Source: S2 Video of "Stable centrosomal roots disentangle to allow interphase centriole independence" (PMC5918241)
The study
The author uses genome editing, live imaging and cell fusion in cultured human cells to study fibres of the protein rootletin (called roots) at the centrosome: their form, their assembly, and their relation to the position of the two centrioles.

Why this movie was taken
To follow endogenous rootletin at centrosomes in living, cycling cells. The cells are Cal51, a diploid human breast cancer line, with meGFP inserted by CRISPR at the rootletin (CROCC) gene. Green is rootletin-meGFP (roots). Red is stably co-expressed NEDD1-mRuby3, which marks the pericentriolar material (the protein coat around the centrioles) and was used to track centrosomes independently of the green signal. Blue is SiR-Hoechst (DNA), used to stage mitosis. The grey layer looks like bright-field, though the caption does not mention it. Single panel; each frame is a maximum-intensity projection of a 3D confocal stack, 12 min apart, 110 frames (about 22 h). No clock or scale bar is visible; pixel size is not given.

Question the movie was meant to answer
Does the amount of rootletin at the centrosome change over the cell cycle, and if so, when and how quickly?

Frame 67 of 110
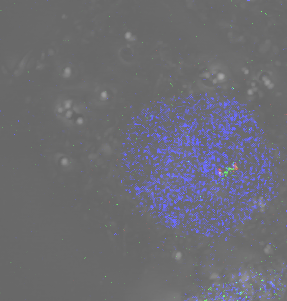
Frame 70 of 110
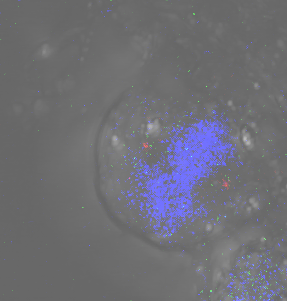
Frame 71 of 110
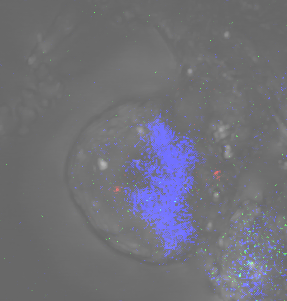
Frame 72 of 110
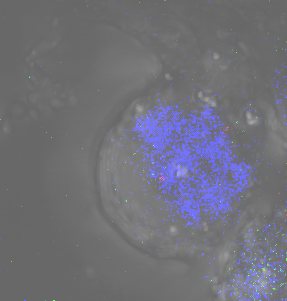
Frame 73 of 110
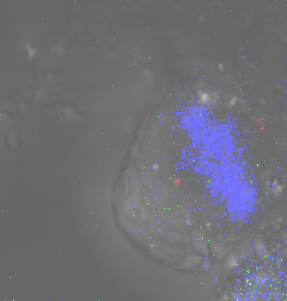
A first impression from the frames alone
Roots shrink gradually before visible chromosome condensation and before the centrosomes separate. Seen: summed rootletin slips from about frame 64, is about 40% of its earlier level at 66-67, a third at 68 and a tenth at 69. The DNA becomes coarse and the foci part clearly only at 69. NEDD1 stays nearly level across the early fall. Established: Nek2 promotes linker release around mitotic entry. Inference: root disassembly may be a graded G2 process that precedes a final release, instead of one sharp event at prophase. SiR-Hoechst texture may miss the earliest condensation.

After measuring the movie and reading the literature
Centrosome fibres start dissolving before chromosomes condense
In the one dividing cell of this movie, the rootletin fibres at the centrosome lose about half or more of their signal over roughly an hour before the chromosomes visibly condense and the centrosomes move apart, which the source paper already reports from 17 cells.

What cannot be tested comes first. The movie has no kinase inhibitor and no cyclin or Cdk marker, so it cannot say what removes rootletin, or whether the early loss is strictly in G2. It holds one mitosis, sampled every 12 minutes.

In that cell (1 of 1) the first reader's order of events is right. Rootletin summed around the NEDD1-marked centrosomes was 0.63 of its interphase level at frames 64-65, 0.38 at 66-67, 0.33 at 68, 0.09 at 69 and nil at 70-74. NEDD1 was steady from 64 to 68. From 63-64 to 67-68 rootletin halved, and none of 46 interphase windows fell as far. The result survives a change of disc size. A ramp fits much better than one step. The foci stayed within 18 pixels through 68, a spacing also seen in interphase, then stood 55 pixels apart at 69.

Several measurements narrow this. DNA looks coarse at 69, but once texture is corrected for DNA fill, 69 is only marginal; condensation is unmistakable at 70, and 63-68 are ordinary. Green is clipped before the fall, so fractions are approximate. From 49 to 63 green and red decline together, so no onset before about 63 is shown. Some interphase intervals show larger single drops than 68-69, and one interphase movie has a twofold dip. Both other rootletin movies opened lack a mitosis, so 0 of 2 can repeat the event.

The best explanation is real, progressive release of rootletin in late G2 or prophase, completed as the centrosomes separate. Bleaching fails because rootletin regrows in the daughters. Nek2 is the established trigger of linker release, and phosphorylated C-Nap1 is high in late G2 cells (PMC4038944); that fits but is not tested here.

The finding is the paper's own. It states that removal begins 'early in mitosis or in late G2', 'prior to both chromatin condensation and centrosome separation', and continues during them. Fig 2C plots the graded fall in 17 cells and Fig 2B seems to show this cell at these frames. Figs 1 and 3 and S2, S3 and S7 Figs add no contrary result.

What remains is the single-cell shape. A ramp with an added drop at 69 fits somewhat better than a plain ramp, but the frame was chosen after looking. One noisy, clipped trace cannot establish two phases. Score low.

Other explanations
1. Focus or depth: about 5% for frames 64-68 (NEDD1 flat, DNA fill recovered); likely contributes at 59-63.
2. Bleaching: under 2%; rootletin regrows in daughters and interphase movies keep about 81% over 50-73 frames.
3. One abrupt step hidden by noise: about 5%; fits worse by delta AIC at least 20.
4. Condensation begun unseen during 66-68: about 35%. Fill-corrected texture shows no rise before 69, but the display is noisy; this changes the stage name, not the visible order.
5. Display clipping: present. It hides early loss and may make the visible fall look later and steeper; it cannot create a fall.
6. Ramp plus a sharper last drop at 69: preferred to a plain ramp by delta AIC 3-9, with frame 69 picked after seeing the data. Possible, not shown.

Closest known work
PMC5918241 (source, opened): same movie, same claim, n = 17. Left over: only the shape in a single cell, which the average does not show.
PMC4038944 (opened in passages; nearest paper outside the source): Nek2 phosphorylation releases C-Nap1 and triggers disjunction; centrosomal phospho-C-Nap1 about fourfold higher in cyclin B-strong late G2 cells. Same process, compatible timing; C-Nap1 in fixed synchronised cells, not rootletin in live cells.
PMC7044459 and PMC4582193 (not opened, search abstracts only): linker lost in late G2/early mitosis; Cep85 restrains Nek2A.

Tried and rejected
Single step: rejected. Bleaching: rejected. Focus: rejected for 64-68, kept for 59-63. Earlier onset than 63: abandoned, because the fit depends on the window and red falls with green. Raw DNA texture as a condensation clock: weakened, because it follows DNA fill; replaced by a fill-matched test in which 69 is marginal and 70 clear. Sharp last release: left open. Four literature searches returned no other single-cell rootletin time course in the titles and abstracts shown; search cover is limited.

